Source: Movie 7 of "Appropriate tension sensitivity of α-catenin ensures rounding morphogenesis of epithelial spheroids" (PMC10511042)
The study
The authors seed dispersed human colorectal cancer cells into non-adhesive V-bottomed rectangular microwells, so that the starting shape of the cell mass is set by the well, and film its shape over time. The cells are R2/7, an α-catenin-deficient subclone of DLD-1, stably expressing wild-type or mutant α-catenin. The mutants differ in how readily α-catenin binds vinculin under tension.

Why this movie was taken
It tests the role of myosin II contractility, using the inhibitor Blebbistatin (50 µM), present from seeding until 48 h. Three panels, left to right: WT; 3RE (R326E/R548E/R551E, increased tension sensitivity); L378P (hypersensitive). Each shows several microwells from above. The labels do not name the drug; from the caption all three panels are taken to be treated, with no untreated control labelled. Phase-contrast, no fluorescent marker. Printed clock 00:00 to 48:00 (h:min), 289 frames, so about 10 min apart. Scale bar 200 µm.

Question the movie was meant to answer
With myosin II inhibited, how does the shape of the cell mass change over time, if at all, and does this differ between the three α-catenin versions?

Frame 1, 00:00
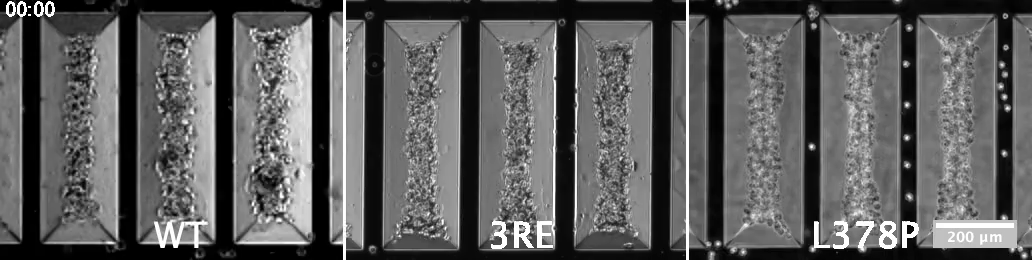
Each microwell holds a few hundred or more DLD-1-derived carcinoma cells that cannot grip the walls, so the forces shaping the mass must come largely from the cells themselves. E-cadherin joins neighbours, and β-catenin and α-catenin couple it to cortical actin. In other work, myosin II pulling on this link opens α-catenin and exposes its vinculin-binding site; vinculin then brings in more actin and strengthens the junction. Cohesive masses normally round up as adhesion and cortical contraction minimise their free surface. 3RE and L378P bind vinculin more readily, so blocking myosin II with Blebbistatin asks whether rounding needs contractility, and whether a sensitised α-catenin can make up for lost tension.

At the start, the cells in all three panels have settled along the groove of the V-bottom as long strips, flared at the ends where they follow the sloping end walls. This shape is imposed by gravity and the well. Individual round, refractile cells remain distinguishable, and the margins are ragged with small gaps, especially in WT, so the cells are packed together but show little sign of compaction into a continuous tissue. L378P looks finer-grained, but seeding density or phase optics could explain that; no genotype effect can be inferred yet.

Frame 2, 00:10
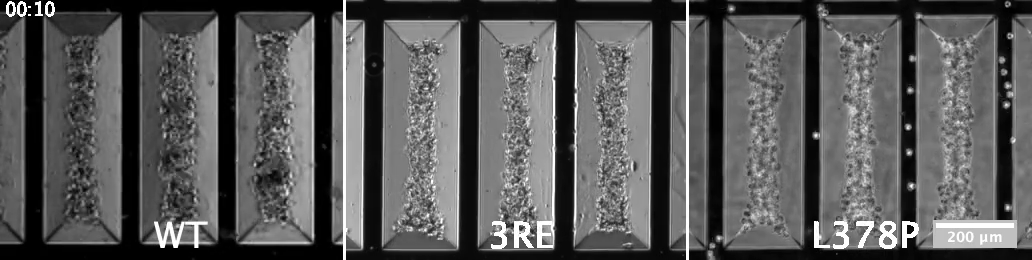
The strips keep their imposed shape in all three genotypes. Length, width and the flared ends are essentially the same after ten minutes, with no sign of the ends drawing inward or the margins smoothing. The cells are still a settled pile rather than a tissue pulling as one.

The main change is inside the strips. WT and 3RE cells have both been reshuffled, so little of the earlier cell pattern survives within the unchanged outlines, while L378P keeps more of its pattern. Loosely attached cells are probably still settling and making first contacts, which needs no myosin II. A small shift of the WT wells and a change in focus and brightness account for part of the WT change, and L378P was imaged with different contrast, so its steadier pattern cannot yet be read as stronger adhesion.

Ten minutes is short for cadherin junctions to mature across a mass this size, so the lack of rounding says nothing yet about Blebbistatin.

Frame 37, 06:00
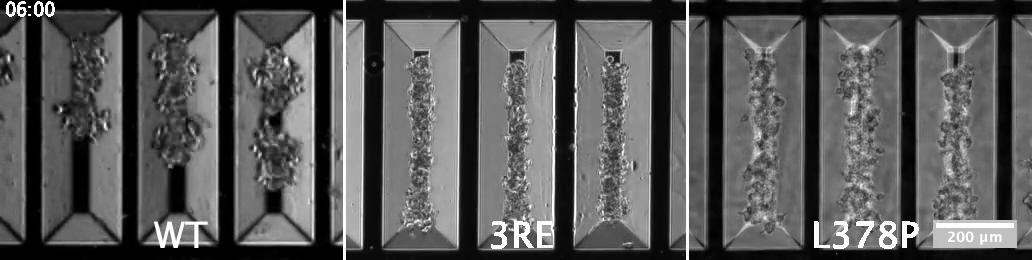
WT cells are gathering into clumps despite Blebbistatin, so some cohesion and shortening occur without normal myosin II activity, or with whatever activity escapes the drug. The WT strips hold most of their length for about three hours, then pull back from one end of the groove from about 04:00, fastest between 05:00 and 06:00. They also bulge and neck into lobes, and one has almost parted in two. WT cells look restless: even at 01:30 and 03:00 their pattern is largely lost from one frame to the next, whereas 3RE and L378P cells have by then mostly settled. E-cadherin contacts and actin-driven protrusions probably draw the mobile WT neighbours together, at first within each lobe.

3RE strips lose the flare at one end within about an hour, then retreat only slightly from that end; they stay narrow, straight and continuous, and some cells still sit on the opposite end wall. L378P strips become lumpier, with clear end withdrawal in one well and a slight one in another. Both mutants therefore keep the imposed shape better than WT. Sensitised α-catenin may stabilise junctions and restrain rearrangement, but differences in cell number or settling could contribute. None has rounded into a single compact mass.

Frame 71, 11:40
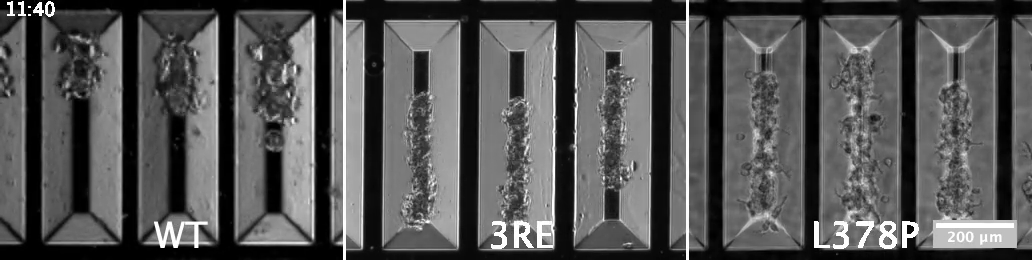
All three genotypes now shorten under Blebbistatin, so at this drug level adhesion and protrusion, or residual myosin II activity, can draw cells along the groove. WT goes furthest: its strips pull toward one end, losing a third or more of their length since 06:00, mostly before about 09:00. The two lobes that had nearly parted rejoin by about 08:00, so WT cohesion is strong enough to pull a necked strip back together. Shortly before 11:40, a rounded cluster about 50 µm across separates from that mass's trailing end.

3RE strips shorten steadily and later, by about a quarter, two from one end and the third mainly from the other, remaining slender. L378P shortens least, by about an eighth in two wells and barely in the middle one. From about 08:00 L378P cells extend thin processes, up to about 30 µm long, over the well slopes, and a few single cells stay on the slope instead of dropping into the groove. Protrusive activity therefore survives the drug, and the surface probably offers some weak hold. Sensitised α-catenin may still restrain rearrangement, although cell number or well tilt could contribute.

WT margins stay ragged, with separate refractile cells, suggesting the masses gather by protrusion and adhesion without strong surface tension to smooth them. Piling up in depth is invisible from above.

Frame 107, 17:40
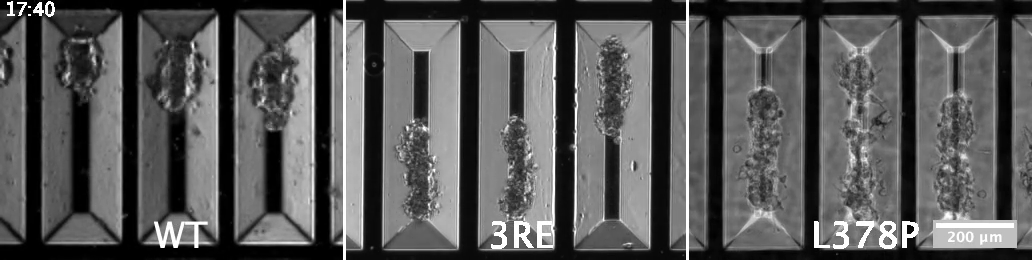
WT masses now compact as well as gather, so Blebbistatin has not prevented tissue-like cohesion. They shorten little more, but their outlines become more ovoid, most clearly from about 15:40, while loose cells still fringe them. The satellite cluster touches its parent mass at about 12:40, parts again, then rejoins by about 14:40 and is absorbed by about 15:40. About an hour later the mass pushes out a new nub at the same end, which is still there at 17:40; whether it holds the same cells cannot be told. Absorption fits adhesion-driven coalescence, but the renewed bulge shows that surface tension is still too weak to hold the outline. Cadherin adhesion, cortical actin and perhaps residual myosin II could supply what tension there is.

3RE strips shorten further but stay elongated. In the third well, the whole mass also travels toward the opposite end from its two neighbours, which argues against a common tilt and suggests uneven adhesion or protrusion.

L378P lags: its outer masses shorten modestly and their withdrawing ends become rounded, while the middle strip keeps its length and necks into lobes. A cluster leaves that strip's flank and sits on the slope from about 13:40; by 17:40 a thin process spans the gap to one lobe. Cohesion there seems to act locally rather than along the whole strip; lower cell number could contribute.

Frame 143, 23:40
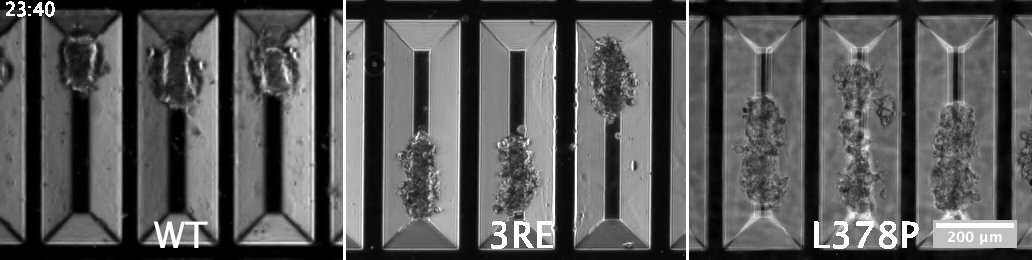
WT masses are now finishing their compaction, so reduced myosin II activity has not stopped them approaching a rounded form. The mass with the nub draws it back in between about 17:40 and 20:40, then tightens until it is almost as wide as it is long; its two neighbours, already compact ovals, change little. A nub merging into its parent fits viscous, adhesion-driven coalescence, with residual contractility a possible contributor. Loose cells still fringe these masses, so incorporation is incomplete. The straight bright lines within them may be groove edges seen through the tissue.

3RE strips keep shortening steadily, by about 15-20%, and broaden; the mass at the opposite end is becoming ovoid. 3RE thus looks delayed rather than blocked.

L378P's outer masses now shorten by 11-16%, nearly as fast as 3RE, while their waists fill in and they widen, so cells are being redistributed within each mass. The middle strip is the exception: it loses only about a twentieth of its length and stays long and lobed, with the loose cluster still beside it, tied by thin processes for much of the interval. Its cohesion does not yet gather all the cells; lower cell number remains possible.

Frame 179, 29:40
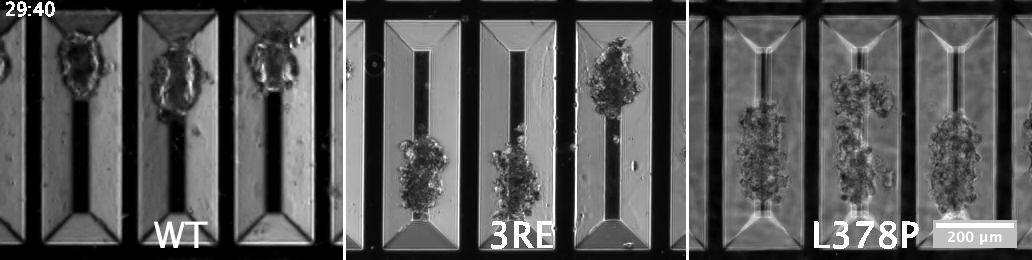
WT cohesion has largely reached a plateau under Blebbistatin: its masses stay compact and change little in length. The middle one, already oval, slips slightly down the groove and becomes a little more even in outline.

3RE masses shorten more slowly, by only about 7%, but broaden by 10-20%, so rounding continues mainly by widening. Refractile cells still stud their margins and a few single cells remain in the groove, suggesting exchange at the surface without strong smoothing.

L378P gathers more than before. Cells of the middle strip's upper lobe reach toward the loose cluster from about 24:40 and meet it by about 26:40, so the cluster is recaptured; the strip meanwhile shortens by about 14%, the most of any mass, and its neck fills in. Both outer masses shorten by about 9% and widen. Protrusion first, then cadherin adhesion, probably drives this gathering, with residual myosin II still possible.

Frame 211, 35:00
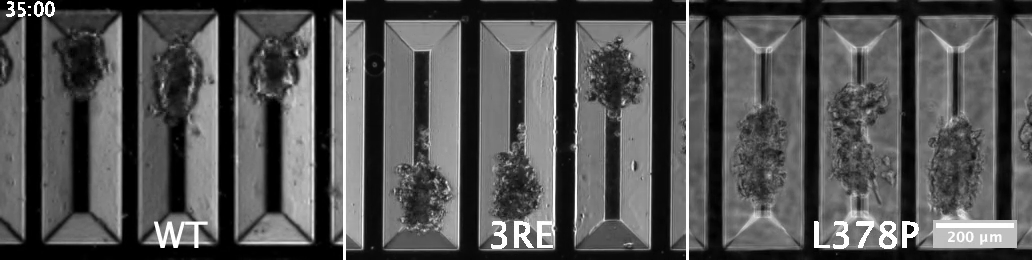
3RE cells keep compacting under Blebbistatin, which supports a delay rather than a block. All three masses become more rounded. One also slides toward the sloping end wall, mostly after 33:10, leaving a few cells in the groove behind it. In its neighbour, cells that stay almost in place become the tip of a short chain as the main mass draws away. Contact with the groove or well surface may be holding these stragglers, while cadherin links to the mass persist in the chain. Margins remain studded with round cells, so surface smoothing is still weak.

L378P's middle strip gathers at least as strongly: it pulls in its upper lobe and the attached cluster and shortens by about 15%. Its neighbours shorten by only about 5% and stay elongated.

In WT, the middle mass lengthens down the groove, so a compact form is not fixed; weak surface tension would allow this. The other two change little. The genotypes thus differ chiefly in timing so far. Adhesion, non-myosin actin dynamics or residual myosin II could drive this slow rounding.

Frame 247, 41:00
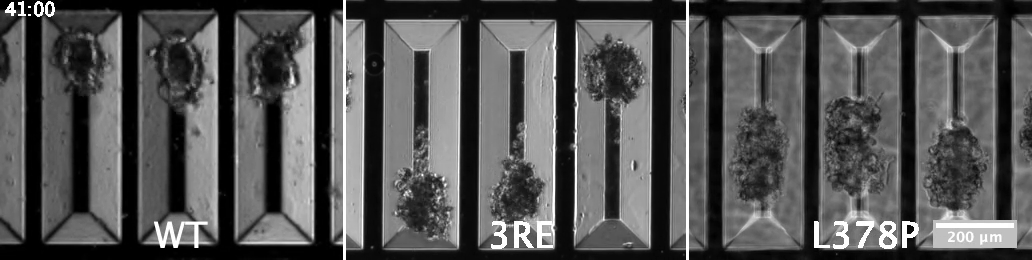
Cohesion continues to round the masses under Blebbistatin, and the slower genotypes are catching up. In 3RE, the mass at the opposite end draws in its trailing side and becomes nearly round. One neighbour slides a little further toward the end wall while its groove cells stay put, so the stragglers and mass now form one longer chain; the other shortens, with its chain tip fixed. The chain cells are probably held between cadherin links to the mass and weak contact with the groove.

In L378P, the middle strip's projecting lobe folds in and its side notch fills, mostly by 40:00, leaving a shorter, blockier mass with some loose cells still beside it. One neighbour becomes clearly more ovoid, its length falling from about 1.9 to 1.5 times its width; the other remains about twice as long as wide.

WT's middle mass gives up the length it had gained and rounds again, so its outline fluctuates around a compact form. An outer WT mass sends an arm of cells toward a corner of the end wall.

Every genotype can therefore compact at this drug level, but L378P remains least rounded. Persistently bumpy 3RE and L378P margins suggest weak surface smoothing; residual myosin II and cell number remain unresolved.

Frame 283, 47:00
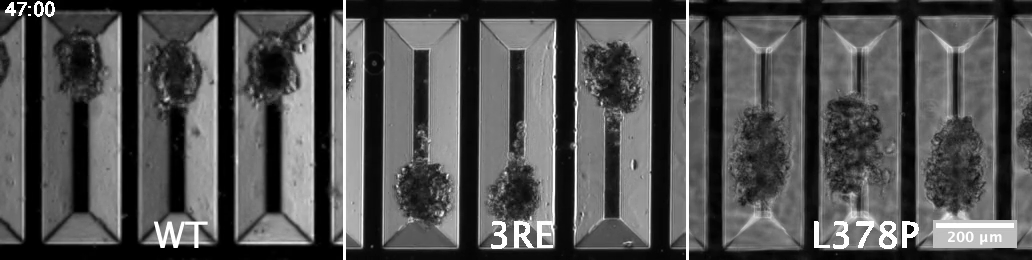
Adhesion still remodels the 3RE masses under Blebbistatin. The one that had slid against the end wall draws in its wall-side lobe, mostly between 43:00 and 44:00, then takes in a side bump by 47:00, becoming nearly round. Its body also shifts back toward its chain, whose tip stays put, so the chain shortens. The earlier slide was therefore reversible, and persistent cadherin links may help pull the mass back toward anchored cells. The neighbour's chain persists. The mass at the opposite end loosens into a longer oval, so the near-round form I described was not stable; weak surface tension would permit such fluctuation.

WT bodies stay compact but their surfaces stay active: a small tongue from the middle mass comes and goes, and an outer mass lengthens its arm of cells toward a corner of the end wall, where it still reaches at 47:00. L378P masses stay bumpy and longer than wide, one of them broadening slightly, with loose cells still beside the middle mass.

By 47 h, all three genotypes have gathered without normal myosin II activity, WT earliest and L378P least. The movie itself cannot show how much the drug slowed this; residual activity and cell number remain possible contributors.

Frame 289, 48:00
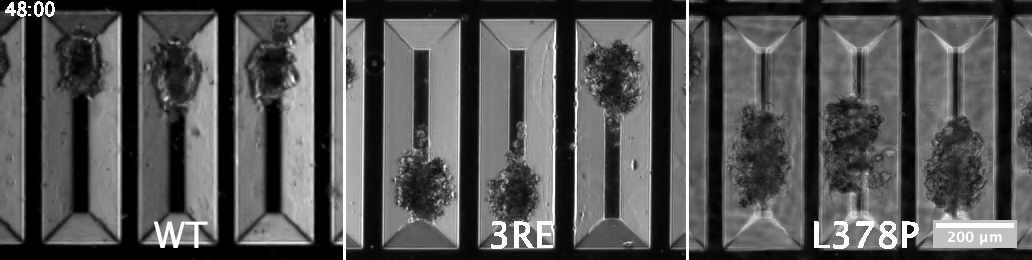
WT cells are still rearranging at the surface under Blebbistatin. One outer mass draws in the arm of cells it had extended toward a corner of the end wall, mostly between 47:00 and 47:30. A small cluster stays against that wall, and a notch opens in the flank beside the arm's base. Cadherin links and actin turnover probably move these cells; residual myosin II could help. Its rim brightens as it reshapes while its two neighbours do not change, so this is a real movement of one mass rather than a focus change.

In 3RE, the mass that had become nearly round turns slightly irregular again, and both chains persist. L378P masses keep their elongated, bumpy form, with loose cells beside the middle one now bridging to its flank.

At 48 h, inhibition has not kept any genotype in its imposed strip shape. WT gathered earliest, 3RE later, L378P least completely. In the paper's companion movies without a named drug, 3RE rounds sooner than here and ends with smoother margins, whereas L378P is still a long lobed strip at 48 h. Across experiments, then, Blebbistatin appears to delay 3RE but to let L378P gather. Hypersensitive α-catenin may need myosin II tension to hold cells in place; that is a guess, and cell number and well differences remain alternatives.

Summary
Carcinoma cells with little grip on the well cohere through E-cadherin, linked by β- and α-catenin to actin, and gather into a mass. At 00:00 all three genotypes lie as ragged strips imposed by the V-shaped groove. With myosin II inhibited, WT strips hold for about three hours, neck into lobes, then withdraw to one end. By 11:40 they are much shorter, and by 23:40 compact; afterwards their outlines only fluctuate, with a passing elongation and an arm extended and withdrawn. 3RE strips shorten later and stay slender at 11:40, then round steadily until about 41:00, two of them trailing cell chains. L378P gathers least: its outer masses shorten slowly throughout, and its middle strip stays long and lobed at 23:40 before folding into a block by 41:00. At 48:00 its masses are bumpy and about 1.6-1.7 times as long as wide. Adhesion and actin-driven protrusion probably power this gathering, with residual myosin II possible.

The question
The movie answers partly. The shape does change under Blebbistatin: every genotype loses its strip form and becomes shorter and thicker. Compare 00:00 with 11:40, 23:40 and 48:00. The genotypes differ mainly in timing and extent, with WT earliest, 3RE later and L378P least complete; by the end 3RE is at least as round as WT. Margins remain bumpy, so gathering does not produce smooth spheres.

The movie has no untreated control, but the paper's companion movies without a named drug suggest what myosin II does. There, cells with full-length α-catenin are compact by 11:40 and 3RE by about 17:40, with smoother margins, so the drug seems to delay 3RE clearly and WT modestly. Untreated L378P is still a lobed strip over 500 µm long at 48:00, against about 265-305 µm here, so the drug appears to help L378P gather. In another companion movie, WT strips given cytochalasin D or jasplakinolide keep their shape for 48 h, so gathering needs dynamic actin; cytochalasin D also impairs aggregation in other cell lines (PMC6361217). These are comparisons across experiments with about three wells each; cell number is not measured and depth is invisible. Blebbistatin is poorly soluble above 10 µM and sensitive to blue light (PMC4886532), so residual contractility remains possible.

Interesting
1. L378P gathers with myosin II inhibited but not in the untreated companion movie. Hypersensitive α-catenin may turn contractility into tight local clusters that resist merging, and lowering tension may free them. The contrast is large; the mechanism is a guess. Matched wells with and without drug, with junctional vinculin and myosin imaged, would test it. Vinculin recruitment to stressed junctions depends on myosin II in MDCK cells, although quiescent junctions keep a myosin-independent pool (PMC3215179).

2. Two 3RE masses trail chains whose tips stay put (41:00, 48:00), and one mass moves back toward its chain by 47:00. Weak surface contact may anchor cells still joined by cadherin. Untreated masses in companion movies also leave cells in the groove, so this is probably not special to the drug or to 3RE. Laser-cutting a chain, or blocking E-cadherin, would show whether it bears load.

3. Clusters leave and are recaptured: a WT satellite parts just before 11:40 and is absorbed by about 15:40, and an L378P cluster that leaves the middle strip by about 13:40 is joined by thin processes and reattached by about 26:40. This suggests that protrusions can bridge gaps and adhesion then merges the cells. The recapture is clear; whether the processes pull is not. Imaging actin in the processes, and cutting them, would test it.

